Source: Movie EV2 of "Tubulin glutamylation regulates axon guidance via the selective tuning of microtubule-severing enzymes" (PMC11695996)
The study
The authors lower or remove microtubule-severing enzymes (p60-katanin, spastin) and tubulin-glutamylating enzymes in zebrafish embryos, and examine spinal motor neurons and larval swimming.

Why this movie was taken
To follow spinal motor axon outgrowth live in Tg(Hb9:GFP) fish, whose motor neurons express GFP (white). Left panel: control morpholino (MOCtl). Right panel: p60-katanin morpholino, 1.3 pmol per embryo, a low dose giving partial knockdown. Fish are anaesthetised and embedded in agarose. Spinning-disk confocal, 20x objective, stacks about 80 µm deep with 1 µm steps, one every 8 min. The legend says 20 to 72 hpf; the methods say mounted at 22 hpf and filmed for 48 h. The printed clock runs from 0 to 2624 min. Arrows mark primary motor neuron axons; arrowheads mark rostral motor nerves. Scale bar 50 µm. Orientation is not stated for the movie; the paper's related still images are lateral trunk views, anterior to the left.

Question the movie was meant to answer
How do spinal motor axons grow out and take their paths over time in control and p60-katanin morpholino-injected fish?

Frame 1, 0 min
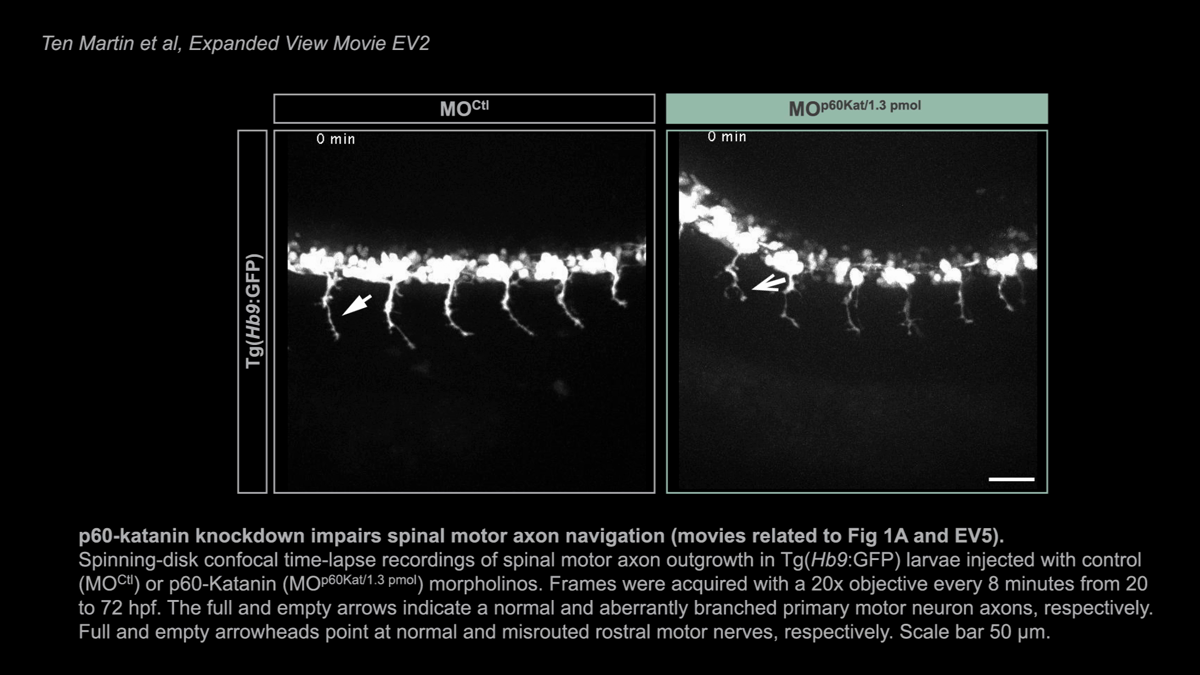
Each spinal hemisegment holds a few primary motor neurons, whose axons leave the cord through a shared ventral exit and grow along the myotome to wire the swimming muscle. From other work, the caudal primary (CaP) axon pioneers the ventral path, pausing near the future horizontal myoseptum, and later secondary axons largely follow the primary tracts. Growth cones steer by guidance cues that reshape actin and microtubules. Katanin cuts microtubules, releasing short polymers and new ends that can support growth, turning or branching, so partial loss tests whether navigation needs a tuned level of severing.

Hb9:GFP already fills a band of motor neuron bodies (and probably some interneurons) and the first axons. In the control, six axons, probably CaP, descend at regular segmental intervals; most are roughly 70 to 90 µm long, thicker near the cord, with a thin distal stretch bending caudally if anterior is left. The last is shorter, fitting the rostral-to-caudal order of development. Katanin morphant axons also exit segmentally and grow ventrally, so exit and early extension survive partial knockdown. The marked axon, however, forks and curls, and several others carry side twigs. The morphant's cord curves at one end, so altered trunk shape or slight delay could contribute.

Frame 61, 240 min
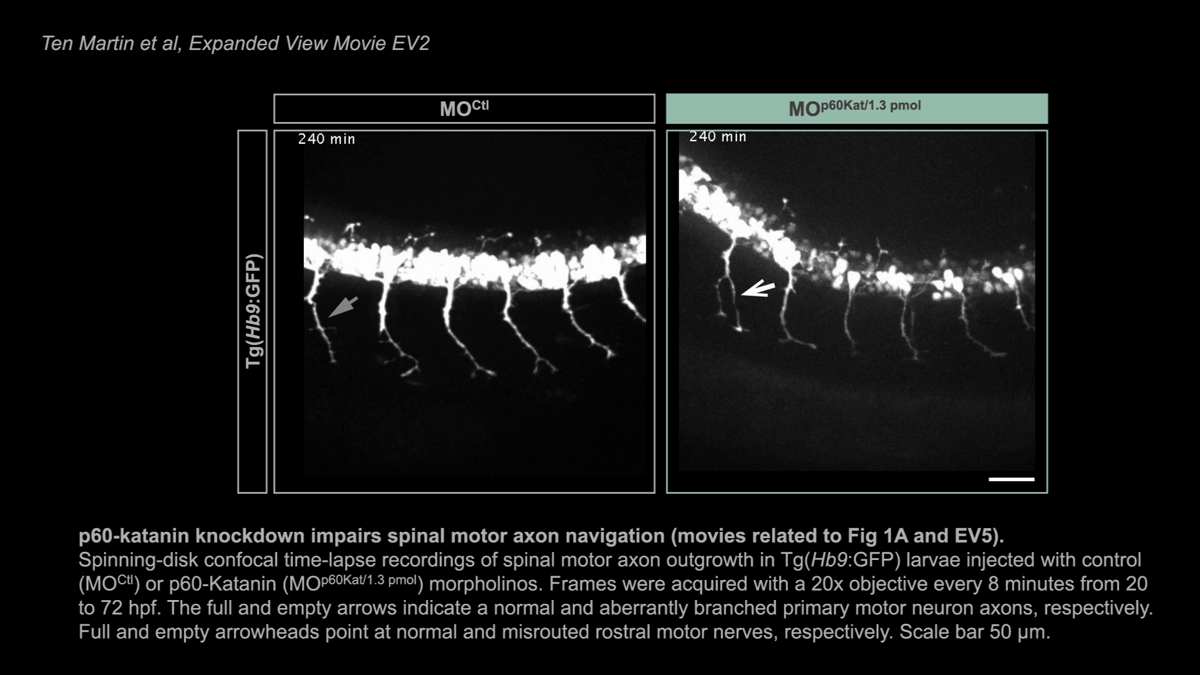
Primary axons keep extending in both fish, so partial katanin loss is not stopping growth here. Control axons gain roughly 35 to 50 µm in four hours, about 9 to 12 µm an hour, follow parallel ventral paths with the same distal bend, and several tips now split into short forks, probably growth cones probing or starting to branch. Most morphant axons also lengthen as single shafts, and since controls sprout similar transient twigs, the side twigs I noted earlier are weak evidence of a defect.

The marked morphant axon is different: its curled fork straightens by about 120 min into two roughly parallel ventral branches, and both persist, one ending in a swollen tip. Reduced severing may have disturbed how microtubules are allotted between branches, so neither is withdrawn, but two axons separating from a shared stem would look the same.

In both fish, fine processes with enlarged tips emerge dorsal to the cord from roughly 70 to 150 min. They are possibly dorsal branches of middle primary (MiP) neurons, which in other work grow a ventral axon before a dorsal collateral (PMC3570319). In the control they appear segment by segment from one end of the cord, as rostral-to-caudal development predicts if anterior is left.

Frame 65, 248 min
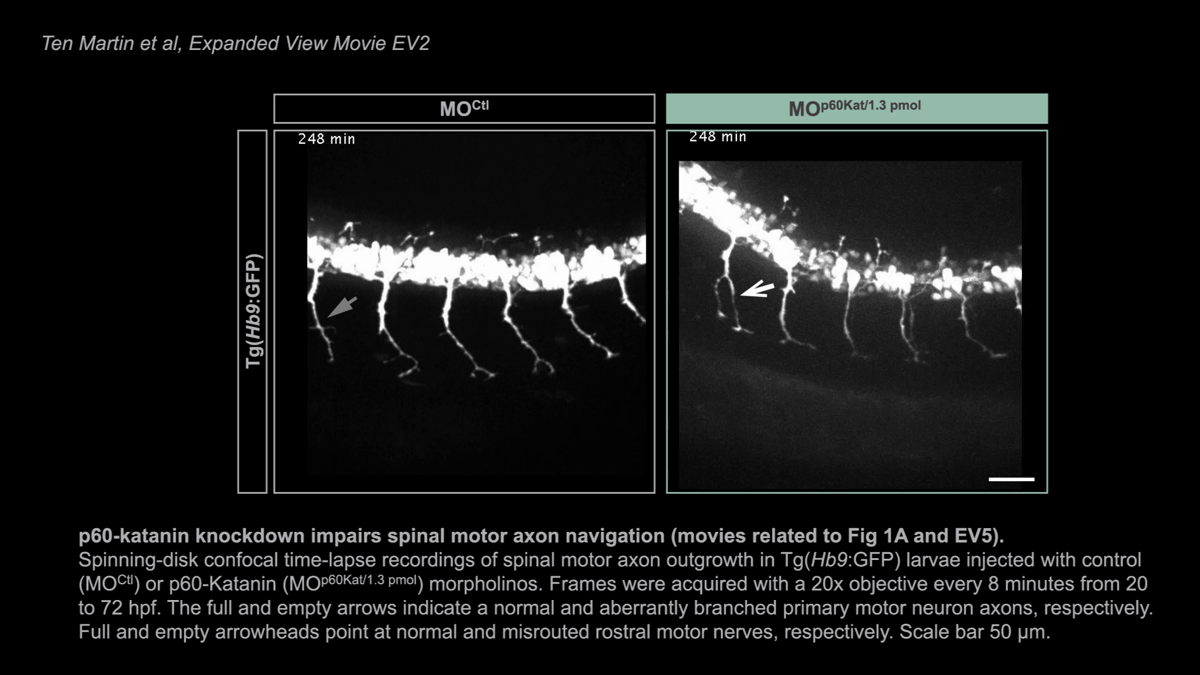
Neither fish changes much in these eight minutes, as expected: at the control pace so far, roughly 9 to 12 µm an hour, an axon would add only 1 to 2 µm. Control axons and most morphant axons keep their length and course. The morphant's field edges jump because the recording was realigned, which also cuts off its last axon, so this is neither tissue movement nor axon loss.

Both branches of the marked morphant axon persist. A thin process at the tip of the longer branch perhaps reaches a few micrometres further caudally, if anterior is left, while the fine processes dorsal to the cord slightly change the shape of their tips. This is probably growth cone probing, which actin can drive within minutes without the shaft advancing.

Another morphant segment has a fainter strand beside its main axon, already there at 240 min. It could be a second axon, which keeps separating axons a plausible alternative to true branching in the marked segment.

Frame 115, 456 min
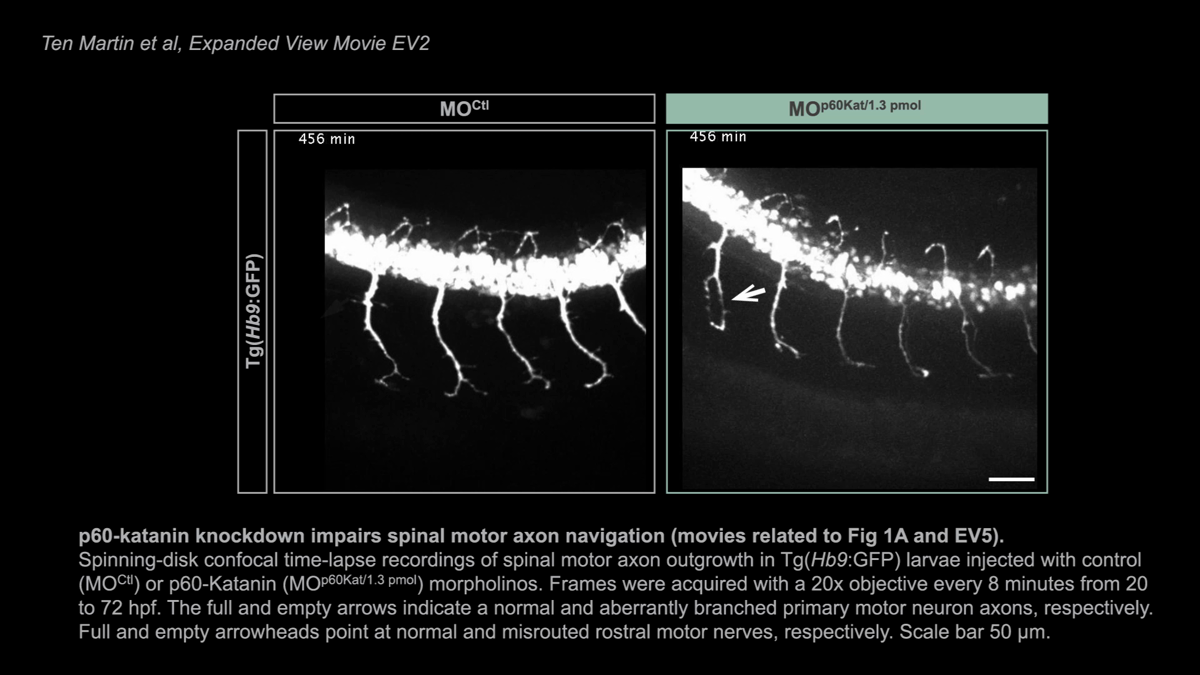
Ventral growth is now slow in both fish, while the dorsal projection expands. Control axons gain perhaps 10 to 20 µm in three and a half hours, and their forked tips keep changing shape, which suggests local exploration and early arborisation. Their shafts also thicken, probably because secondary axons are joining them, although GFP build-up would look similar.

Fine dorsal processes lengthen into segmental arches in both fish, strengthening the MiP reading and suggesting that partial katanin loss spares dorsal outgrowth here.

The marked morphant axon keeps its split but barely advances ventrally. From about 290 min its two branches converge at their tips, outlining a narrow loop, and the side branch later looks thin and beaded. Both branches probably still respond to a shared path or to each other, so the defect may lie in branch control rather than in the ability to extend. Two axons re-meeting, or overlap in depth, would look the same. Neighbouring morphant axons mostly remain single, so the defect is patchy, as partial knockdown might produce.

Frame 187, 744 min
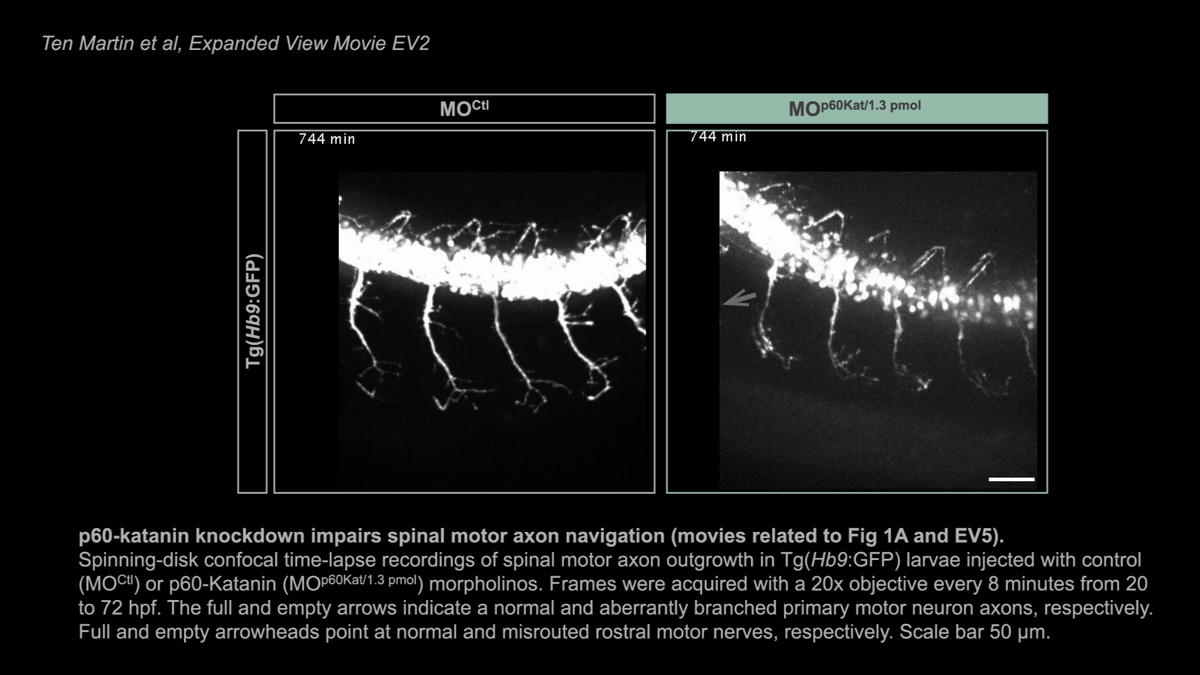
Motor axons in both fish are shifting from ventral pathfinding to building muscle arbors. In the control, tips gain only about 10 to 20 µm in nearly five hours, but the terminal forks become bushier and short side twigs sprout from the shafts, most clearly in the more caudal segments if anterior is left. Actin-driven twigs that capture microtubules probably become lasting branches.

Morphant axons branch too. From about 600 min the marked axon's nearest neighbour sends a beaded branch from its distal bend back toward the cord, roughly 30 µm long by about 650 min and 45 µm by about 700 min, while the next axon grows a distal cluster of twigs. Partial katanin loss therefore does not prevent branching, although growth back toward the cord is not seen in these controls.

The marked axon's loop persists until about 600 min, and a hooked side twig forms just below its cord exit on the caudal side. It then leaves the field as the recording shifts, so the loop's fate is unknown.

Dorsal arches in both fish sharpen into inverted Vs as a second limb extends back toward the cord, perhaps along the slanted segment border. Two morphant arches look double by 744 min; their matching offset suggests movement during the stack, though added axons are possible.

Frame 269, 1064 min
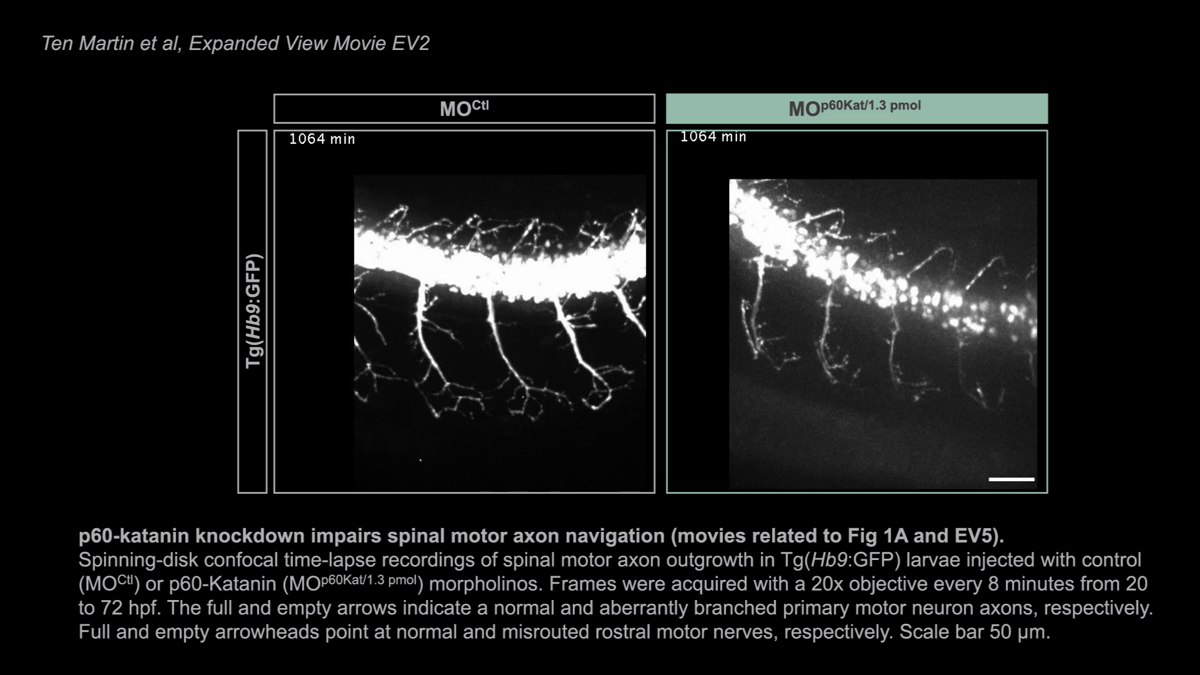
In the control, motor axons are now filling in their muscle territory more than extending into it. The main shafts gain little ventral length over these five hours, while their terminal forks elaborate into wider, finer meshes that nearly bridge the gaps to neighbouring segments. Side twigs just below the cord exit also lengthen, and many persist for hours, so they are probably microtubule-stabilised branches rather than transient probes. Dorsally, extra fine processes link or overlap the arches.

Morphant axons keep their ventral paths and small distal clusters, with some side branches, but their arbors spread less than the controls'. Reduced severing could limit the microtubule supply to new branches, yet developmental delay or the dimmer GFP hiding thin twigs would look similar. This is therefore not clear evidence of a branching defect.

The morphant arches that looked double now appear largely single, which supports movement during the stack rather than added axons. The marked axon stays outside the field.

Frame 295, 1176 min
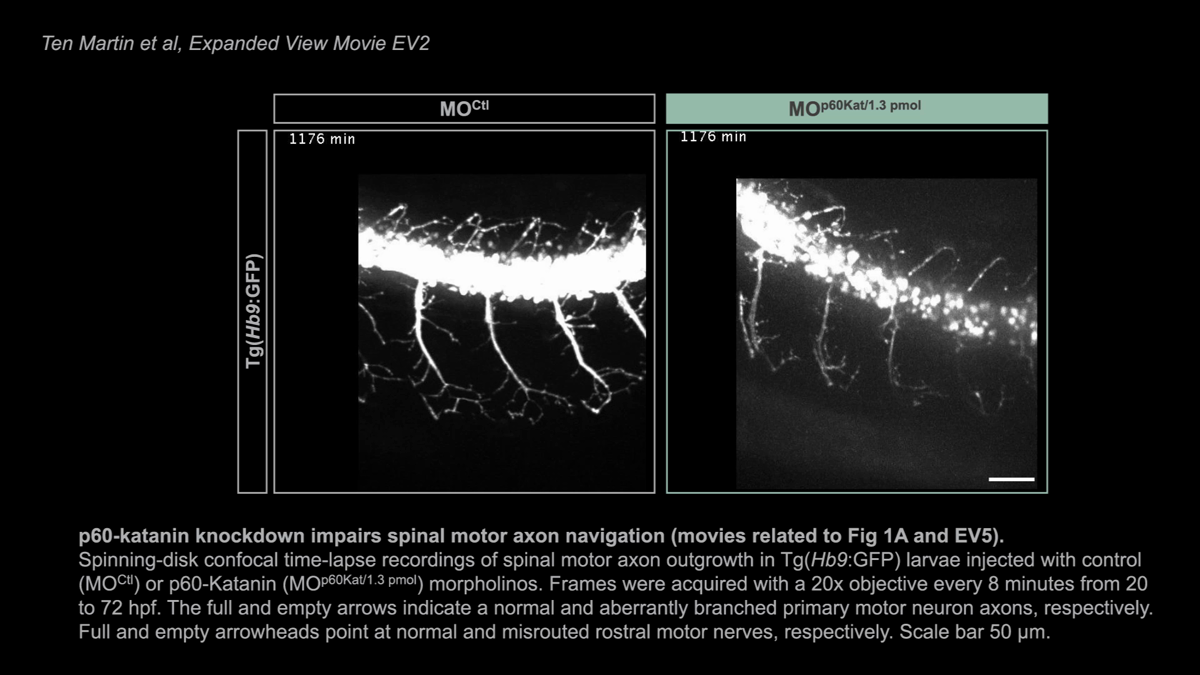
A morphant motor nerve starts a new side branch in these two hours, while main routes in both fish hold. Just below the cord exit of the third axon still in view, a thin process absent or barely visible at 1064 min is roughly 20 µm long by about 1130 min, leaning rostrally and ventrally if anterior is left. Partial katanin loss therefore does not block late sprouting. It could carry secondary axons, which in other work leave the cord after the primaries.

Control shafts gain no clear ventral length. Their terminal meshes keep the same overall reach while individual twigs change shape, so the main branches are probably microtubule-supported and the finest tips are still exploring with actin. Morphant shafts, distal clusters and dorsal arches also persist, with no clear catch-up with the control.

Beside the first axon still in view, the beaded branch that grew back from its distal bend now runs roughly 70 µm along the shaft, so it is a lasting branch and not a passing twig.

The shaft of the most caudal clear morphant axon grows fainter while its hooked ending stays visible. Loss of signal with depth is more likely than degeneration, since I see no clear fragmentation.

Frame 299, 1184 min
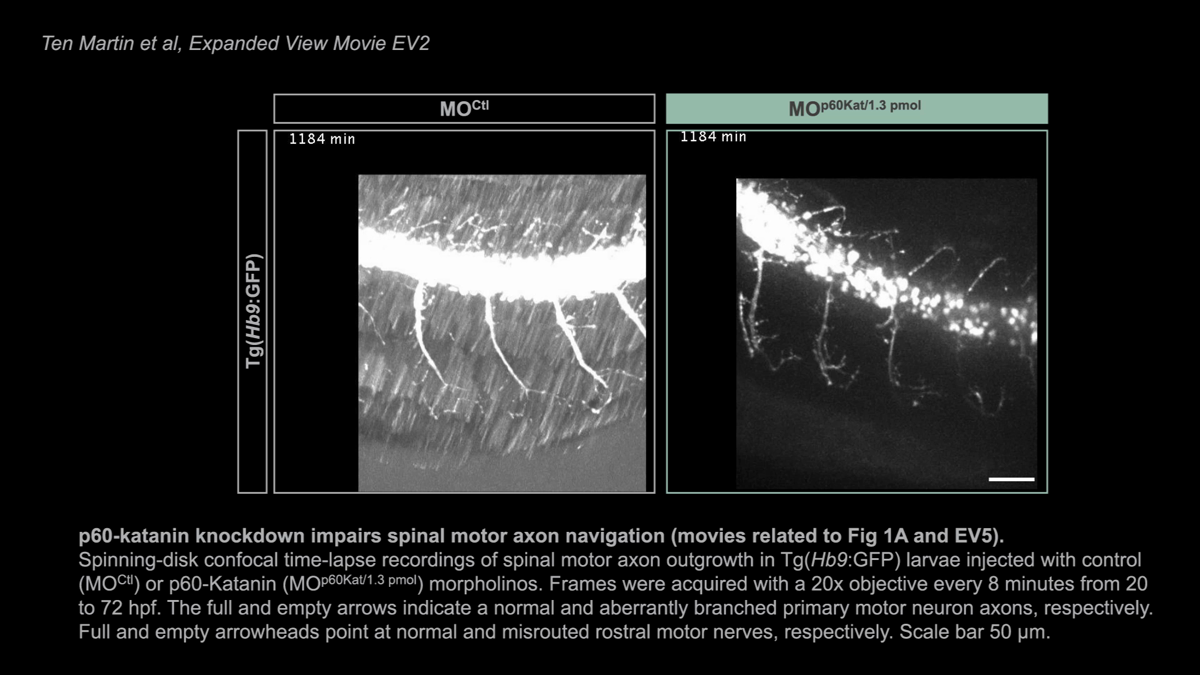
The motor axons did not visibly remodel in these eight minutes. The control muscle has suddenly become visible, but this is almost certainly a change in acquisition or display: the featureless area outside the muscle brightens too, and GFP could not build up across every fibre so fast. The fibre signal is probably weak reporter expression or autofluorescence that was previously below the display range.

The control shafts keep their positions and bends. Their terminal meshes and side twigs look broken or missing because the brighter muscle hides thin processes, so I would not read this as pruning or degeneration.

The muscle does supply context: the shafts cross the oblique fibres at a steep angle, so side branches could reach many fibres. Fibres also continue some tens of micrometres ventral to the arbors, apparently leaving muscle that the visible branches have not reached.

The morphant's axons, twigs and dorsal arches are essentially unchanged. From here, twig counts and brightness cannot be compared fairly between the fish.

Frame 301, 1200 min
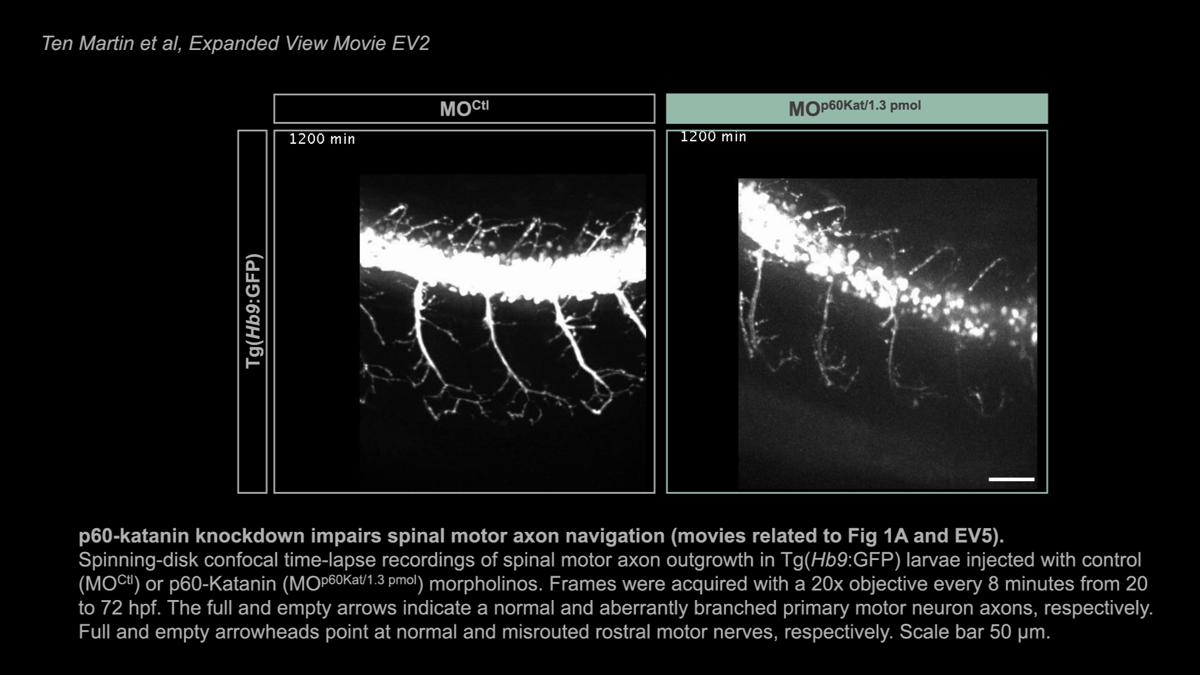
The control motor arbors are intact: their terminal meshes, side twigs and dorsal arches are all visible again now that the muscle signal has dropped back out of view. Axons could hardly rebuild so many branches, or muscle lose its GFP, in 16 minutes, so this confirms that the bright muscle was an acquisition or display change and that no pruning occurred. Twigs that stood out even against the muscle, such as the blunt cluster below one cord exit and the hooked ending of the same axon, keep their shape and position.

Control shafts do not advance measurably. Side branches up to roughly 40 to 50 µm long leave their upper halves, so the axons are probably supplying muscle along their length as well as at their tips.

Morphant shafts, distal clusters and arches also hold. I was wrong that arbors could not be compared from 1184 min onward: rough comparison is possible again, and the morphant's still look sparser, although its dimmer GFP and possible delay remain alternatives to reduced branching.

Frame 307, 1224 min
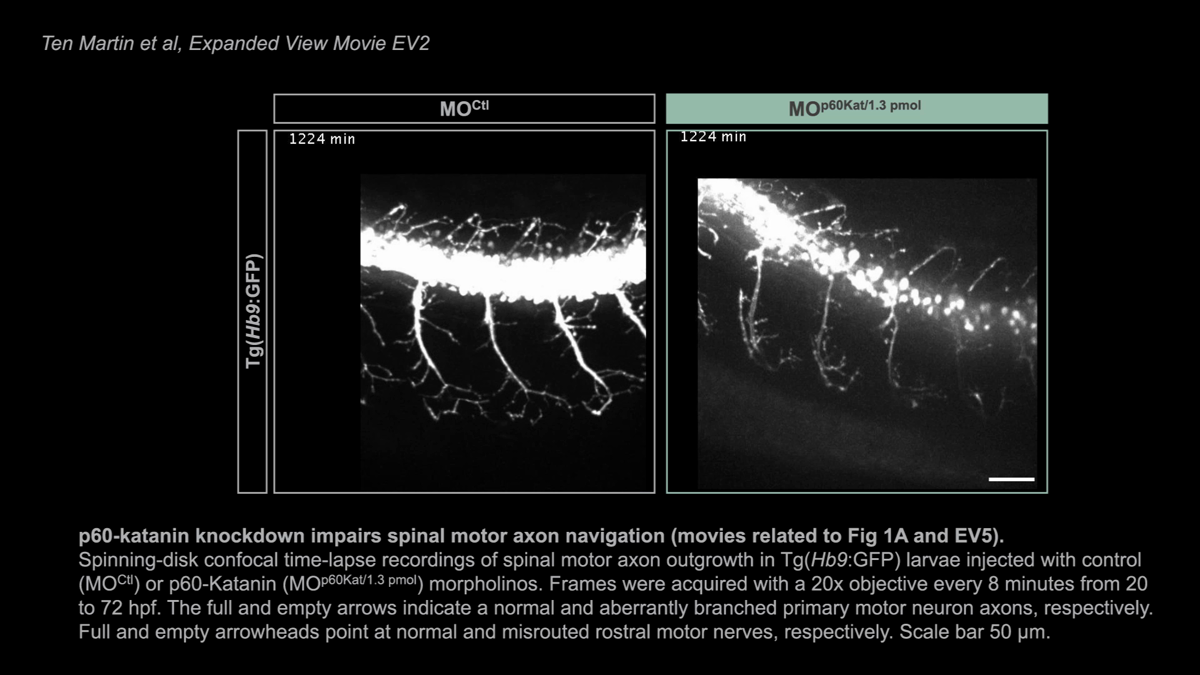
Established motor arbors stay stable over these 24 minutes. Control shafts, terminal meshes and side branches show no clear growth or loss, and the morphant's distal clusters and dorsal arches keep their shape.

The morphant recording now includes roughly 45 µm more tissue beside its first axon, bringing back part of the originally marked segment. Curled processes just below the cord lie on the caudal side, if anterior is left, where the marked axon carried a hooked twig before it left the field, so they are probably that twig and its later neighbours, now longer. Beaded fragments farther ventrally fit its distal twigs. All were exposed rather than newly grown, and its shaft and loop are still out of view.

The beaded process beside the first axon meets the shaft near its distal bend and ends well short of the cord. That matches its growth back from the bend and makes it a lasting, recurrent branch, probably microtubule-supported. Some deeper cord cells look dimmer, probably because the sampled depth shifted, so this is not evidence of cell loss.

